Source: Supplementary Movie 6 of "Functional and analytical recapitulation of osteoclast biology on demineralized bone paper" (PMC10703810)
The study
The authors culture mouse bone cells on demineralized bone paper (DBP), a 20 µm thick slice of bovine compact bone with the mineral removed. Osteoblasts are grown on it for 1 week, then bone marrow monocytes (BMMs, the precursors of osteoclasts) are added. Vitamin D3 and prostaglandin E2 (VD3/PGE2) are given to stimulate the osteoblasts, and the cells are followed by time-lapse fluorescence microscopy.

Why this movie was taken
It is a close-up of individual cells of the BMM/osteoclast lineage in the coculture on DBP while VD3/PGE2 is present. Green is eGFP, carried by the BMMs and any cells derived from them. The osteoblasts come from DsRed mice, but no red cell signal is visible in the two frames checked. Single panel; live imaging inside a CO2 incubator, 10x objective. The printed clock (hh:mm) runs from 00:00 to 24:00; how long after the start of stimulation 00:00 falls is not stated. Scale bar 50 µm. A red arrow was added by the authors.

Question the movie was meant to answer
How do the green cells behave, individually and towards one another, during stimulated coculture on DBP?

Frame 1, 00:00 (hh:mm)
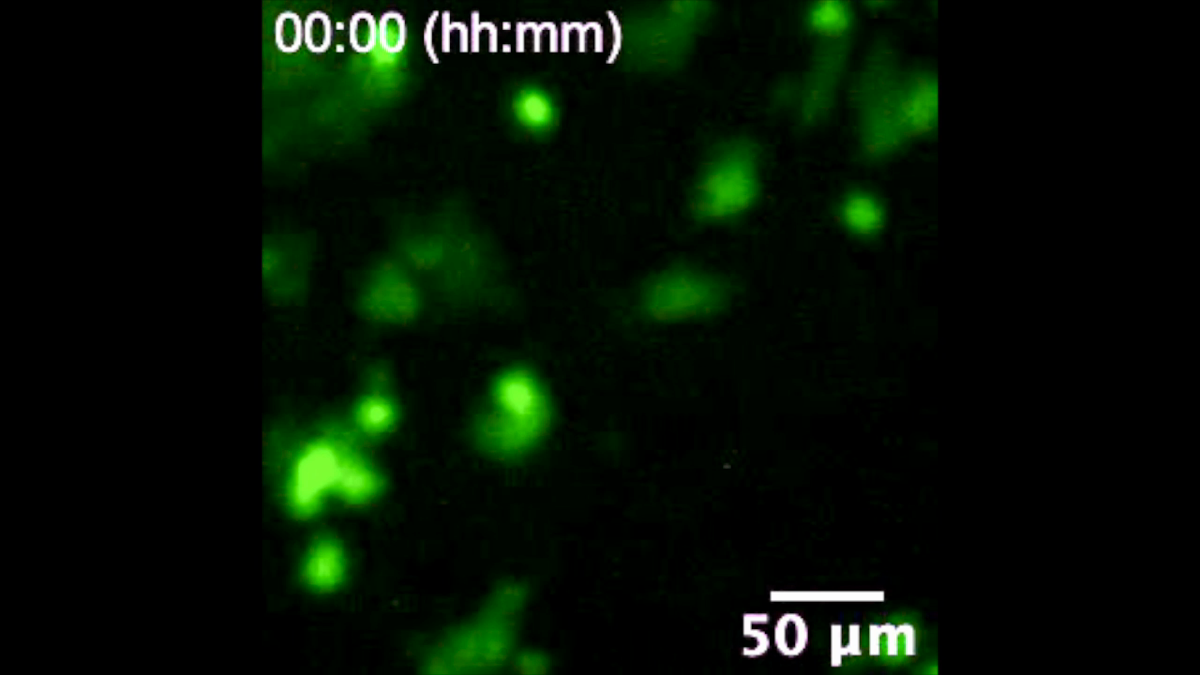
The eGFP cells are bone marrow monocytes and their descendants, living on demineralized bone paper with an osteoblast layer that gives no visible signal here. In bone, osteoblasts control how many osteoclasts form. From other work, VD3 and PGE2 make osteoblasts raise RANKL and lower its decoy, OPG; together with osteoblast M-CSF, RANKL binding to RANK drives monocytes through NFATc1 toward the osteoclast fate. Committed precursors then migrate, touch and fuse, using proteins such as DC-STAMP, into multinucleated cells that resorb bone. The movie asks how individual cells move, meet and perhaps fuse under this stimulation.

At the start the population is mixed and mostly mononuclear-sized. Some cells are compact, bright and rounded, roughly 15–20 µm across, probably loosely attached or little spread. Others are dim and broad, up to about 50 µm, as expected when a cell flattens and its cytosolic eGFP thins out, though some may simply lie out of focus. A few elongated cells suggest polarity, but one frame cannot show migration. Several bright cells crowd into a cluster, and one compact body overlaps a broader cell. These contacts could precede fusion, but stacking or simple adhesion would look the same, and without a nuclear or membrane marker multinucleation cannot be judged.

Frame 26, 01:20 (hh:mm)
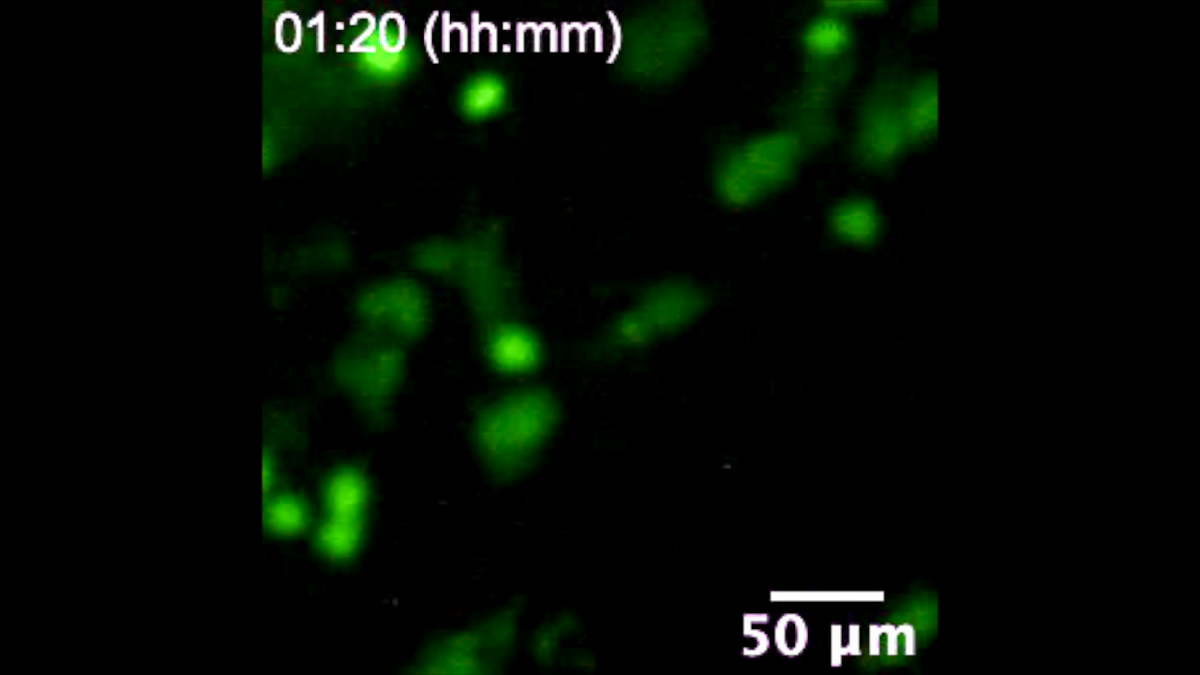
The eGFP cells are actively migrating and trading contacts, with no convincing fusion so far. The compact cell that overlapped a broader neighbour stays on it for about 40 minutes, shifts to its edge by 01:00 and is clear of it by 01:20. That pairing was therefore stacking or transient adhesion. As it leaves, a dim, irregular cell has extended toward it, and the two now appear to touch.

The bright cluster likewise loosens abruptly between 00:40 and 01:00 into separate rounded cells, so it was an aggregate rather than a syncytium. Two of these cells are then paired, while others have probably moved out of view.

Spread cells move as well. A spindle-shaped cell sends a process toward that same broad cell at 00:20 and advances about 20 µm by 00:40, while the broad cell pushes out a short lobe to meet it. No link forms, the lobe withdraws by 01:00, and by 01:20 the spindle cell has drawn back about 8 µm, probably by actin-driven protrusion followed by retraction. A rounded cell travels about 25 µm net. Near the cluster, a compact cell may have flattened into a dim, broad one, though mistaken identity is possible. Such approaches could let precursors sample partners, but ordinary monocyte motility would look similar.

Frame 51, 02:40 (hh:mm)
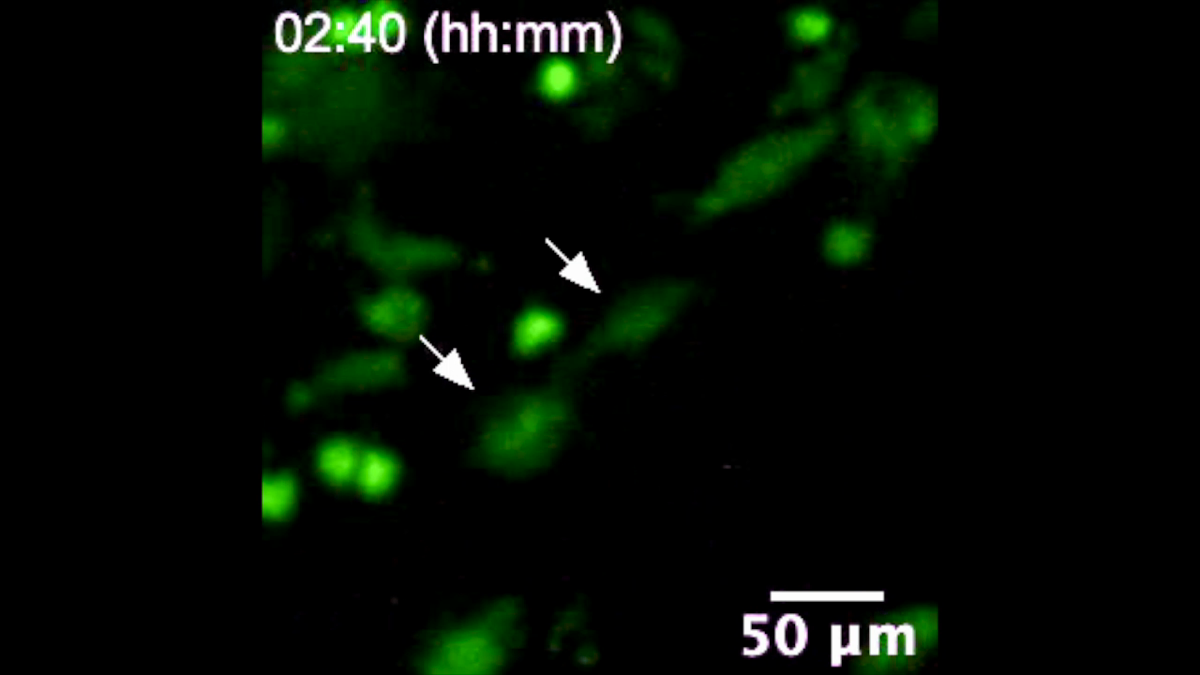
Two precursors are establishing contact through a thin process, a possible first step toward fusion. The spindle-shaped cell already has a faint extension at 01:20. By 02:40 this reaches the edge of the broad cell, forming a dim bridge between the pair the authors mark from 02:20. Their bodies hardly move, so protrusion closes the gap, probably by actin polymerization. In other work, actin-rich protrusions help osteoclast precursors fuse. Here the bodies remain distinct, and since both carry eGFP, cytoplasmic mixing cannot be read.

Most other contacts stay reversible. The irregular cell withdraws from the compact one and is clearly separate by 02:20. The two paired round cells part by 01:40, and two round cells pair again by 02:20 with a visible boundary at 02:40. Farther off, a broad cell stretches from about 45 to 70 µm and narrows, showing polarization or traction along its axis, without a clear shift of its body.

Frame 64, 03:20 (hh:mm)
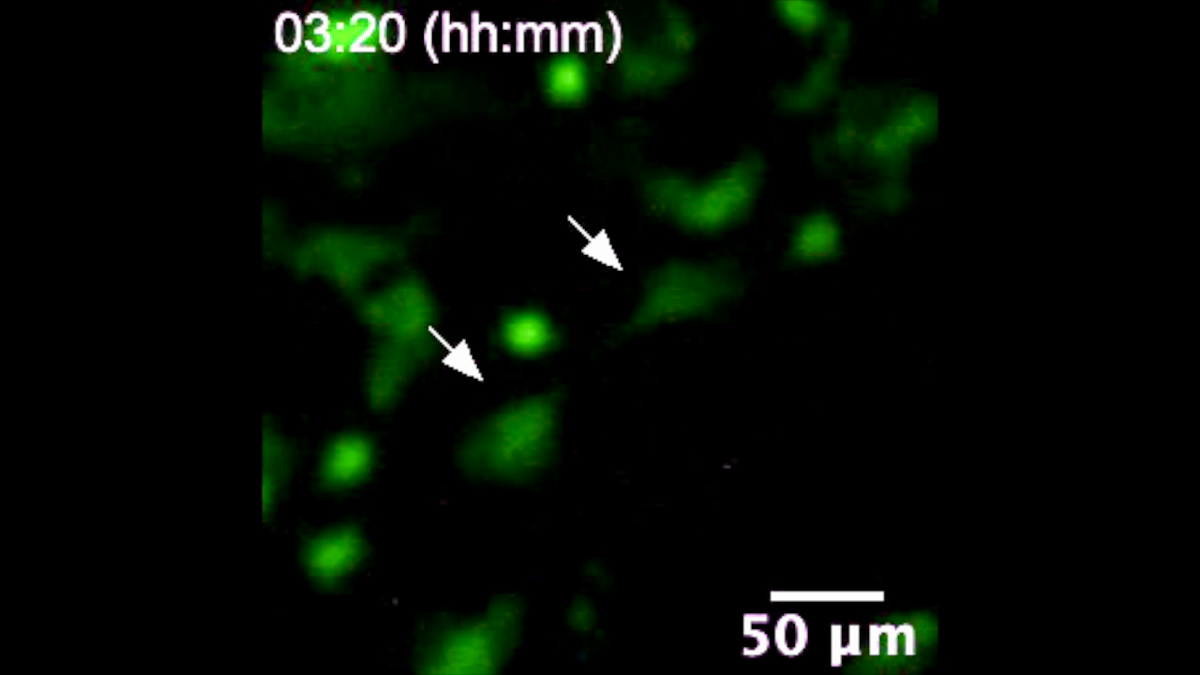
The marked pair loses its visible bridge, so that contact has not yet led to fusion. By 03:00 the spindle-shaped cell is moving away, and by 03:20 its body has shifted roughly 20 µm. A tapered tail still points back at the broad cell, whose facing edge is drawn into a corner. This suggests residual tension or polarity between them, though a tether too thin to detect could remain.

The long, stretched precursor now completes a migration step: its far end retracts while the opposite end advances, carrying the body about 25 µm toward the spindle-shaped cell. Its earlier elongation was therefore probably traction before rear release, likely driven by actomyosin contraction.

The two round cells swing around each other and look almost merged at 03:00, yet two separate bodies lie about 40 µm apart by 03:20, arguing against fusion. Meanwhile, an elongated neighbour shortens against the compact cell and then re-extends, and the irregular cell reaches back, forming an apparent three-cell chain whose membranes cannot be resolved.

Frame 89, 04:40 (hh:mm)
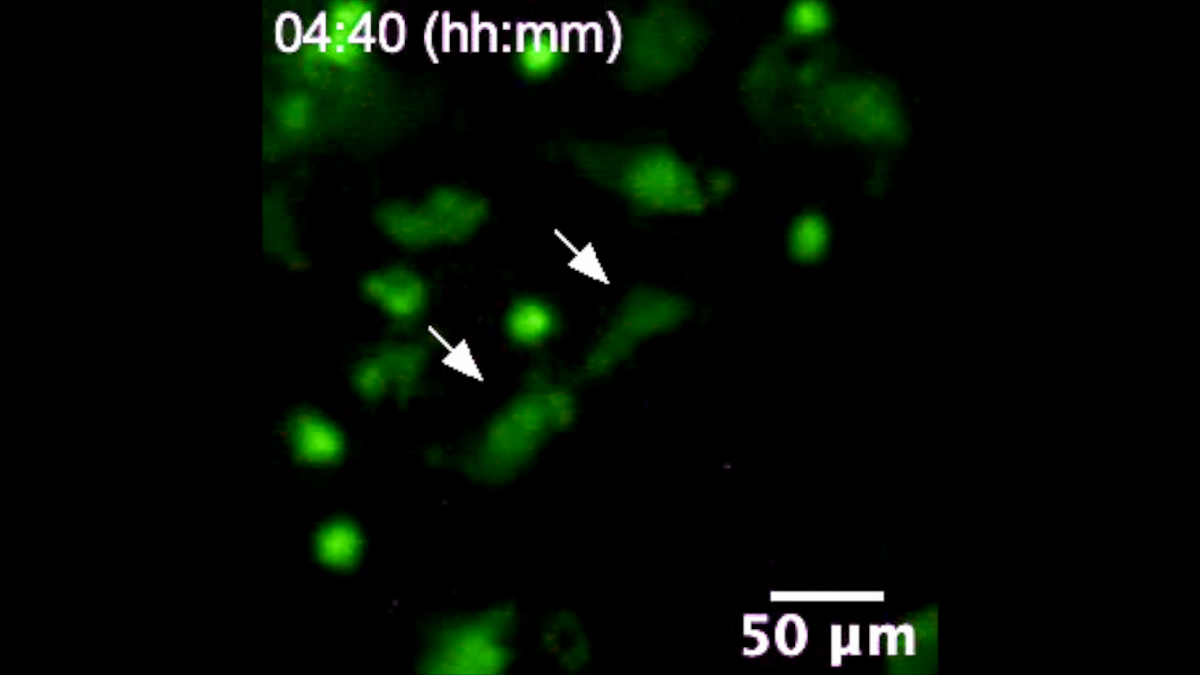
The marked pair re-engages: both precursors polarize toward each other and rebuild the contact they had lost. The broad cell's facing corner lengthens by 03:40, the spindle-shaped cell extends its tail by 04:00, and a thin eGFP link is restored at 04:20, about as bright as the one at 02:40. The spindle cell's body moves roughly 25–30 µm back toward its partner, while the broad cell elongates along the same axis with little displacement. At 04:40 the link persists as a dim strand, the broad cell's near end has spread into a wider front, and it extends a short rear process. Returning to the same partner suggests local attraction or pulling on a retained fine tether, perhaps through actomyosin, though chance is possible. The two bodies stay distinct, so cytoplasmic fusion is not evident.

Other precursors keep contacts brief. The apparent three-cell chain loosens, partly regroups and resolves into three bodies by 04:40, showing that it was not a syncytium. Its lower member briefly reaches the nearby compact cell at 04:20, then withdraws. The formerly stretched migrating cell extends a thin front process, then mostly retracts it, consistent with exploratory protrusion.

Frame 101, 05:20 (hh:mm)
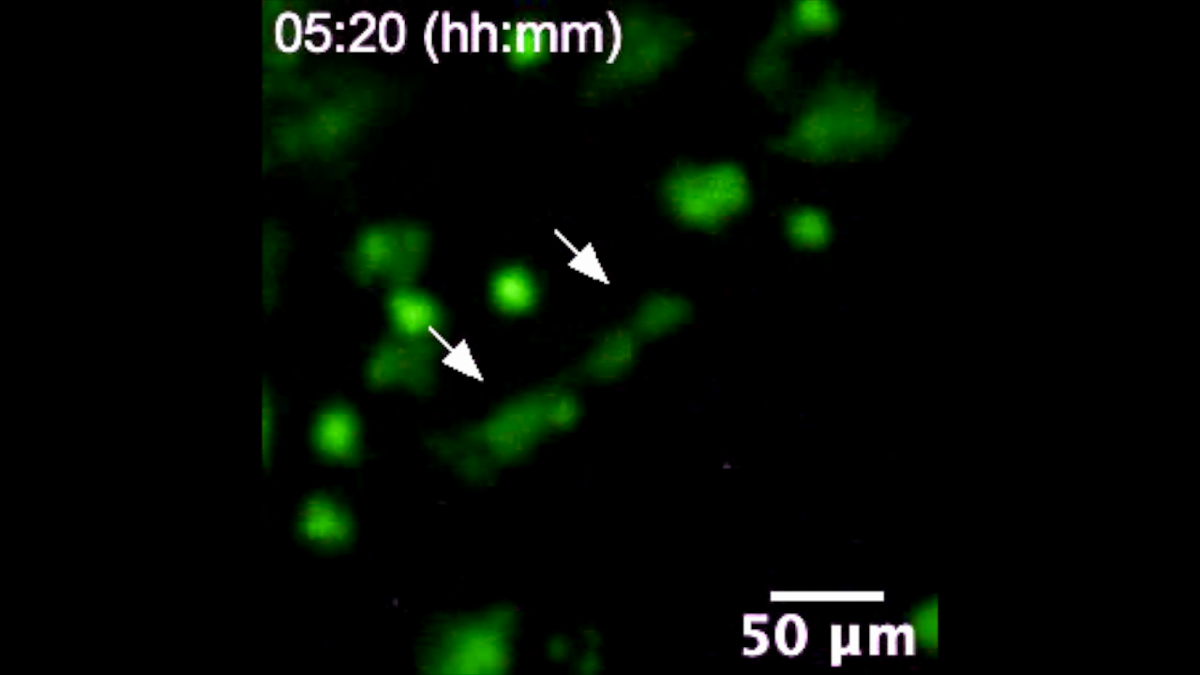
The marked precursors hold their contact under tension. At 05:00 the spindle-shaped cell draws back about 10–15 µm, and the link that was broken by a similar retreat at 03:00 now holds, stretching into a long, thin, eGFP-filled process with both bodies tapering into it. By 05:20 the spindle cell has returned and become two similar lobes, each roughly 20–25 µm long and joined by a narrow neck, with the nearer lobe faintly linked to the broad cell. Probably the adhesion has strengthened and cytoplasm, perhaps with a nucleus, is being drawn along the process by actomyosin. Division or a previously hidden second cell could look similar, and a continuous signal cannot distinguish an open bridge from tightly apposed membranes. The broad cell meanwhile extends a dim process from its opposite end, so it has not simply merged with its partner.

The tapered migrating cell nearby retracts its tail and becomes compact and brighter, as expected if its cytoplasm gathers into a thicker body. The three-cell chain reassembles by 05:20 with distinct bodies, again favouring repeated adhesion over fusion.

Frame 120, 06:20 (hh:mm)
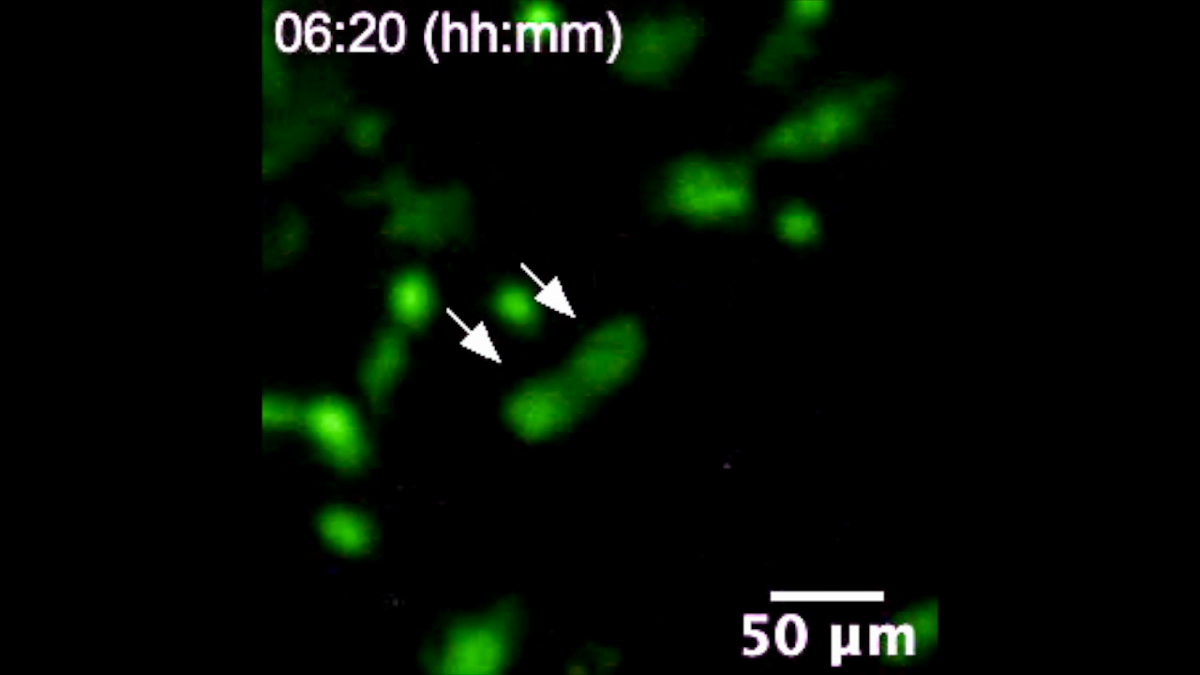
The marked pair moves from a thin bridge to a broad junction, the strongest candidate for fusion so far. By 05:40 the spindle cell's two lobes have rejoined into one body, so the earlier narrowing was probably a transient constriction and not division. The bodies abut by 06:00, and by 06:20 they form a two-lobed unit with a waist roughly 20 µm wide. The broad cell retracts its rear process while the spindle cell's far end also draws in, shortening the pair from about 135 to 80 µm. Both cells therefore pull inward, probably through actomyosin contraction and rear release. A fusion pore may have opened and widened, but tightly pressed membranes would look the same because both cells carry eGFP, and the waist persists.

The three-cell chain breaks as its upper member leaves; the lower one forks by 06:00, then narrows toward another compact cell. Elsewhere, a broad cell extends a fine process to the former migrating cell, starting another contact.

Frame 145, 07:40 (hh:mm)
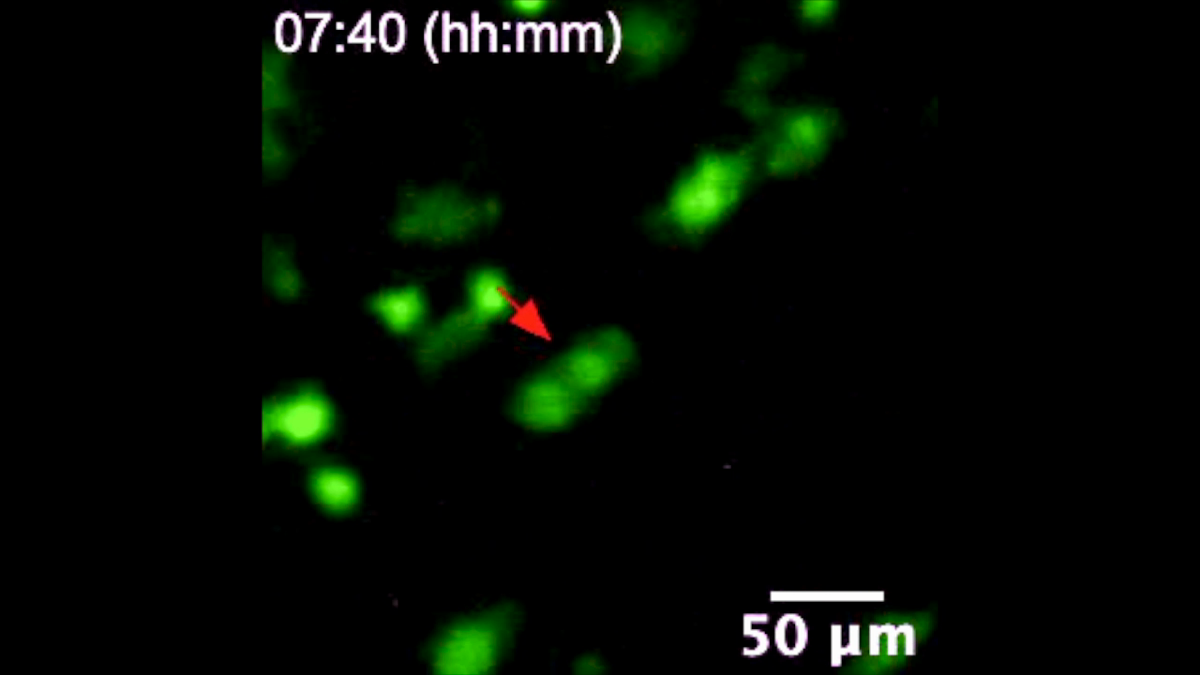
The marked pair consolidates into one compact body, strengthening the case for fusion. Its length falls from about 80 to 65–70 µm and the waist shrinks to a slight notch. At 06:40–07:00 one lobe is much brighter than the other, but by 07:40 two bright centres sit about 25 µm apart, down from roughly 40 µm. These may be two nuclei gathering in shared cytoplasm, though thick regions of two tightly pressed cells would look the same. The authors now use one arrow, probably because they judge the pair fused, but eGFP alone cannot show membrane merger.

A second candidate appears: the former migrating cell stretches toward a small round cell at 07:00 and abuts it at 07:20. By 07:40 only one brighter body is distinguishable there, so fusion, stacking, engulfment or departure of the round cell all remain possible.

In the former chain, the dim cell briefly bridges two bright neighbours, releases the lower one, then reorients to touch another compact cell. Most contacts thus remain exchangeable.

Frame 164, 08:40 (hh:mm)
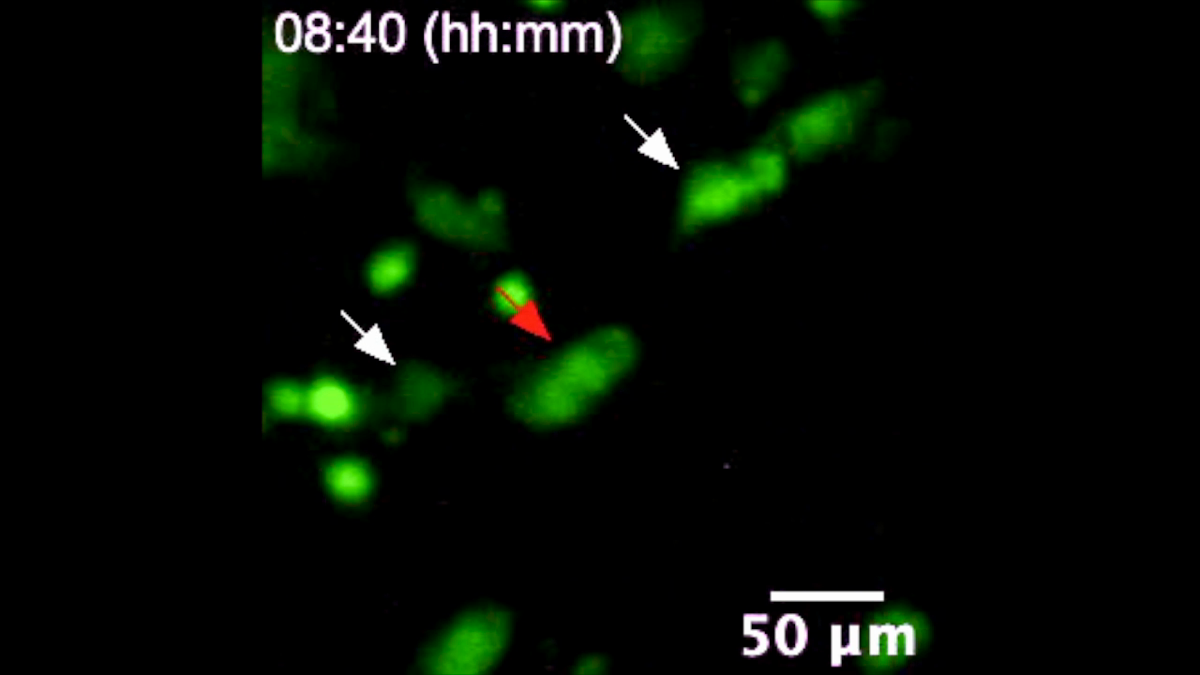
The marked pair now behaves as a single cell, the best support yet for fusion. At 08:00 a notch still separates a large, bright lobe from a smaller one, but by 08:20 the waist has gone, and at 08:40 one smooth, nearly evenly bright body spans about 65 µm. An open fusion pore that widens while the actin cortex remodels would probably let the two bodies round into a shared outline like this. Tight overlap is less likely but not excluded, and nuclei remain uncounted.

The second candidate weakens: a small round lobe, about 15 µm across, reappears against the former migrating cell at 08:20–08:40. Its round neighbour was therefore probably overlapped rather than fused or engulfed, though a new bulge could look similar.

The dim cell releases one compact neighbour, touches the other at 08:20, then withdraws about 25 µm and faintly reaches toward a bright cell. The authors newly mark this cell and the second candidate, without stating why.

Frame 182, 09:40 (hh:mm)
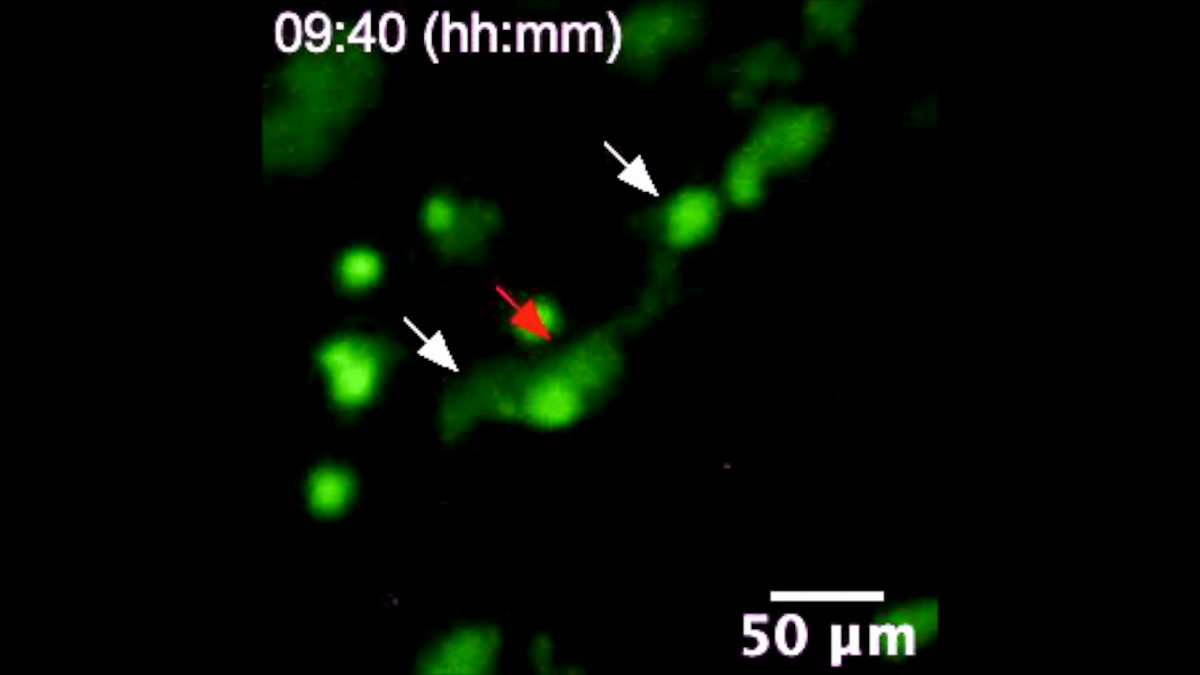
The probably fused cell now becomes a meeting point for two more precursors, as expected if osteoclasts grow by adding partners one at a time. The dim cell turns from its bright neighbours, elongates by 09:00 and closes a roughly 20 µm gap to touch the merged body by 09:20. By 09:40 it lies broadly against it, but its dimmer eGFP stays distinct, so free cytoplasmic mixing is not evident. On the opposite side, the former migrating cell sends out a faint process at 09:20. By 09:40 a dim strand about 40 µm long links the pair while its body rounds up, probably pulling cytoplasm inward. Chemoattraction is possible, as is chance contact.

The merged cell is no longer evenly bright: one end concentrates eGFP. The total eGFP of the merged cell and the dim precursor barely changes (about 5% from 09:20 to 09:40), so this is probably cytoplasm thickening at that end, perhaps around nuclei, and not another cell arriving on top.

The small round lobe leaves the former migrating cell and joins an elongated neighbour, confirming a separate cell and arguing against that earlier fusion candidate.

